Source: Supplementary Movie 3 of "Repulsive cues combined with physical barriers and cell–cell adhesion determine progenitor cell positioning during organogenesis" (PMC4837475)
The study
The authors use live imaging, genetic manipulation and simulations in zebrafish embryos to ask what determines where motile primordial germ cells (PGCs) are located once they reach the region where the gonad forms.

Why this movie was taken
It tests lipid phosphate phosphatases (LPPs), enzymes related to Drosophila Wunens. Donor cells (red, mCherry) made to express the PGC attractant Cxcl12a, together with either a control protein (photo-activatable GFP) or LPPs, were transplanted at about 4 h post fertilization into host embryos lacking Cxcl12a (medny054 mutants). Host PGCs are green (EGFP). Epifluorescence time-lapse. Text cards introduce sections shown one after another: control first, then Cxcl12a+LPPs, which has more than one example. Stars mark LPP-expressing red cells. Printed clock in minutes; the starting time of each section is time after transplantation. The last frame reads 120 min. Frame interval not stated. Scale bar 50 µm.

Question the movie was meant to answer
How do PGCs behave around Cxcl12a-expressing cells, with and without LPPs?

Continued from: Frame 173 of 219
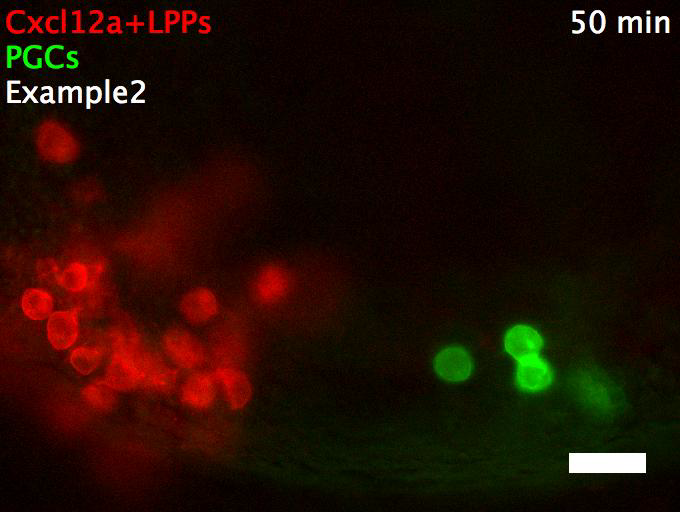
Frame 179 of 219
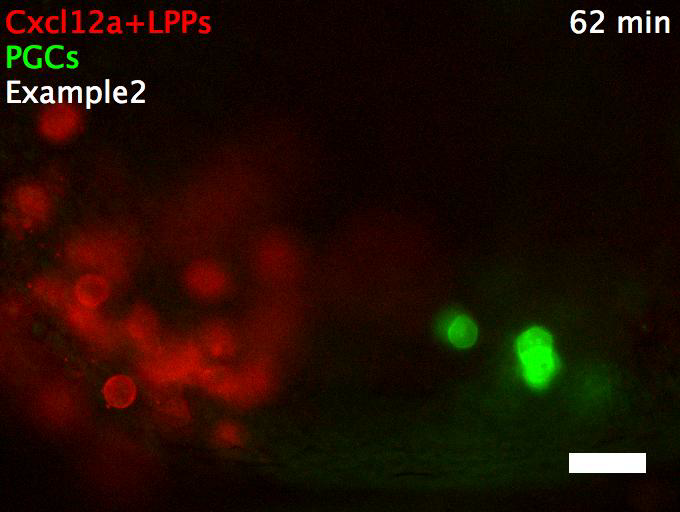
The leading PGC probably divides, so the pause I noted from 46 min may have been mitotic rounding and not a failure to sense Cxcl12a. It stays round and nearly still to 52 min, shows two overlapping outlines by 54 min, and then two adjoining bodies. Each is roughly 19-20 µm across against about 25 µm for the original, near what halving its volume predicts. A second PGC rising from depth remains possible. In zebrafish, PGCs do divide during migration, and dividing cells generally lose polarity.

The two cells shift about 20 µm sideways to the donor direction, so the gap to the nearest distinct donor stays near 125 µm. The bright pair stays together; its lower cell bulges into lobes at 58-60 min, perhaps blebs, then stacks more closely with its partner.

Donors spread and blur, probably partly by moving in depth. A faint mCherry haze nearer the PGCs could mark deep donors, but no contact tests LPP effects here yet.

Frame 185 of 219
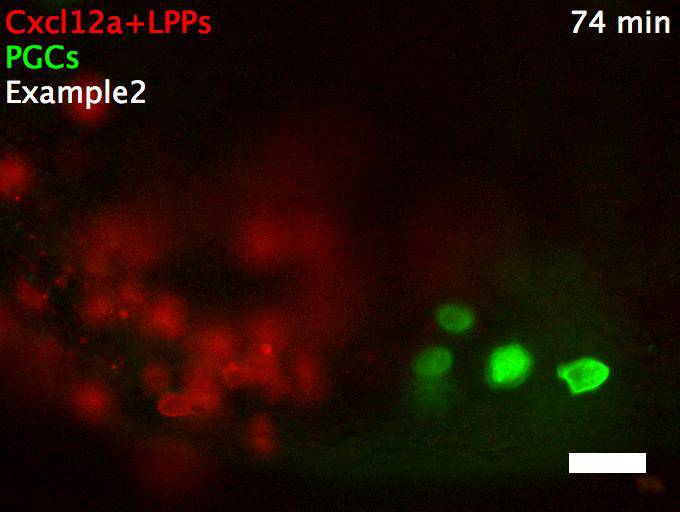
The PGCs break their pairings and crawl as individuals, but still without a shared heading. The two probable daughters of the leading PGC stay joined until about 72 min. One then heads toward the donors, ending about 30 µm from its sister, which barely moves; a later separation fits division but does not exclude stacked cells. From 64 min the bright pair parts too: one PGC travels about 30 µm away from the donors, trailing a narrow tail at 68-70 min that is probably a late-retracting rear, while its partner moves about 20 µm toward them. Motility is therefore robust, with at best uneven guidance by Cxcl12a.

Donors expressing LPPs remain healthy enough to proliferate: two rounded ones become pairs of smaller cells by 64 and 66 min. The graft's near edge also advances about 30 µm toward the PGCs, accounting for most of the gap's fall from roughly 130 to 80 µm. With no contact yet, the PGC moving away is not evidence of LPP repulsion. A dim signal beside the leader may be another, deeper PGC.

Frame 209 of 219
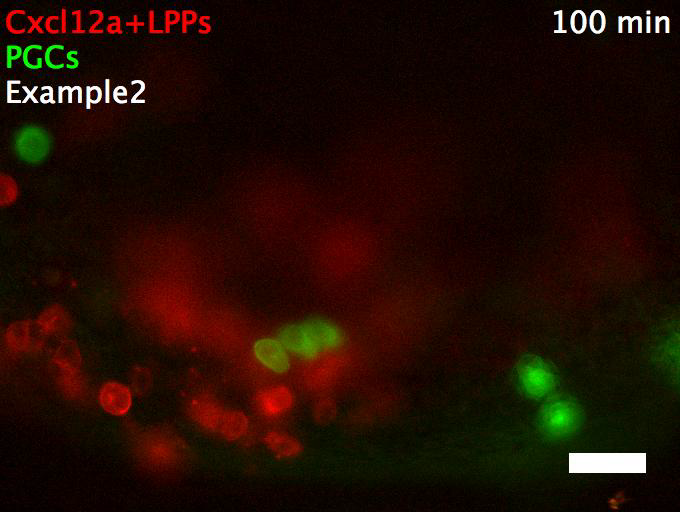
Three dim PGCs now run persistently into the group of LPP-expressing donors, the clearest sign in this embryo that PGCs still detect Cxcl12a. Their front advances about 100 µm in 26 min, roughly 4 µm/min and fastest after 82 min, while the donors' near edge advances only about 25 µm. The deep signal noted earlier resolves as the third PGC, although overlapping outlines leave unclear which member leads throughout. The front cell passes the first starred donor at about 19 µm, centre to centre, at 88 min, close enough that their outlines nearly touch, and moves on without settling. It then comes within about 25 µm of a second; by 100 min it is sliding past, about 30 µm away. This again fits attraction with weak retention, but blurred donors beneath the followers could be contacts, and other sources could draw them onward.

The two bright PGCs stay behind, and each rounds up and gives way to two smaller, touching bodies, one by 84 min and the other at 90-94 min. The first two are joined by a thin bridge at 86 min before parting, so division is likely in both. Another PGC, entering at the far side, approaches an edge donor, reaching about 35 µm.

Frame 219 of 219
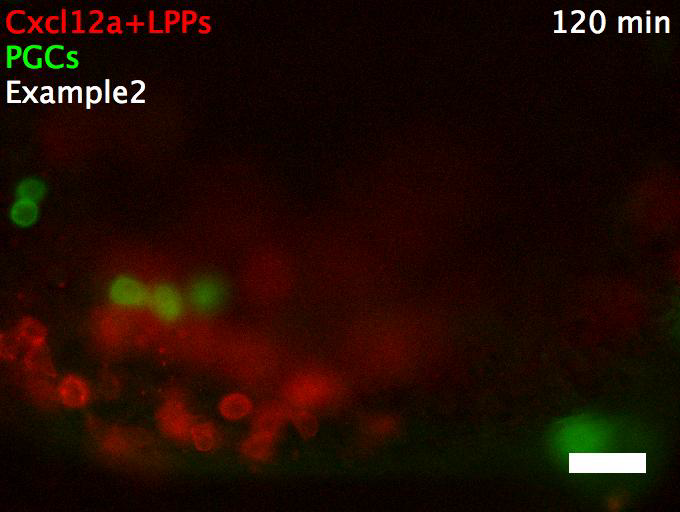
The three PGCs leave the second LPP-expressing donor and keep crawling along the graft, again without settling. The leading cell travels about 100 µm in 20 min, and focused donors drift only about 25 µm in a similar direction, so most of this is motility. The front cell ends roughly 100 µm from the second donor, up from 30 µm. The followers also leave the blurred donors beneath them, so any contact there was brief. The trio now overlaps other deep donors, so contact remains possible and the final front cell may be a different member, since the outlines cross near 114 min.

The PGC near the edge donor rounds up, then becomes two smaller touching bodies by 110 min, probably dividing, while the donor leaves view. The bright pair blurs in depth and does not approach.

Together the examples suggest that LPPs leave Cxcl12a attraction intact but weaken the retention seen in controls, perhaps by depleting a lipid locally. The lipid itself is not measured, and differing graft geometry and competing donors limit the comparison.

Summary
Zebrafish PGCs crawl as single cells and steer by Cxcl12a, probably through Cxcr4b. In these Cxcl12a-deficient hosts, transplanted donors are the main attractant source. In the control, one PGC reached a detached donor by about 22 min, several crowded around donors by 60 min, and PGCs remained against three donors at 112 min, though still shifting sides. Capture was incomplete: two PGCs left donor groups between about 60 and 86 min and neared another donor, some PGCs stayed distant, and some donors stayed bare.

With LPPs, approach continued but lasting clusters did not form around any clear donor. In example 1, between 56 and 120 min, the arrowed PGC travelled from donor to donor, came close or touched, and moved on until it reached the field edge beside the last group. In example 2, PGCs lay about 150 µm from the graft and shuffled without shared direction for roughly an hour. From about 74 to 100 min three dim PGCs ran into the graft, then continued along it to 120 min, while two brighter ones stayed behind and apparently divided. LPPs may deplete a lipid PGCs need locally, but no lipid was measured.

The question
PGCs approach Cxcl12a-expressing donors with or without LPPs, but with LPPs they fail to stay at individual donors that can be followed. The movie answers this partly. Approach and lasting clusters in the control are clear (frames 8-62), but control PGCs can also exchange donors, so the difference is one of degree. Serial approach and departure is best seen in example 1 (frames 83-145) and supported by the trio in example 2 (frames 185-219). Contact is often unresolved because donors lie out of focus, and the trio still overlaps deep donors at the end. One control embryo, few tracked cells, differing graft distances and competing donors limit the comparison. The movie shows weak retention; it does not distinguish repulsion, lipid depletion or a reshaped Cxcl12a gradient.

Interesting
First, PGCs apparently divide while migrating. In example 2 one rounds up from 46 min and becomes two smaller bodies by about 56 min, and others follow from 84 to 110 min; a control PGC probably does the same at 46-50 min. Other work reports about three divisions per PGC during migration, with polarity rebuilt after each (PMC8260996). Mitosis may interrupt guidance, so pauses could be mistaken for repulsion. I am fairly confident of division; a nuclear or histone marker with confocal stacks would test it.

Second, the three dim PGCs run as a loose file while two bright PGCs nearby do not follow. They could share a local gradient, follow one another, or differ in responsiveness or depth; the bright ones were also probably dividing. My confidence is low. Cxcr4b internalization or calcium imaging, and ablation of the leader, could separate these.

Third, whether LPPs change PGC speed is unclear. Over 2 min steps the arrowed PGC averaged about 6 µm/min and two control PGCs about 4 µm/min. Net speeds overlap more: about 3.4 µm/min for the arrowed PGC over an hour and 2-4 µm/min for converging control cells, against about 5 µm/min for the trio's front after 82 min. Tissue drift and local gradients differ, so a motility effect is only a suggestion. Drift-corrected 3D tracking with catalytically inactive LPPs would test it.

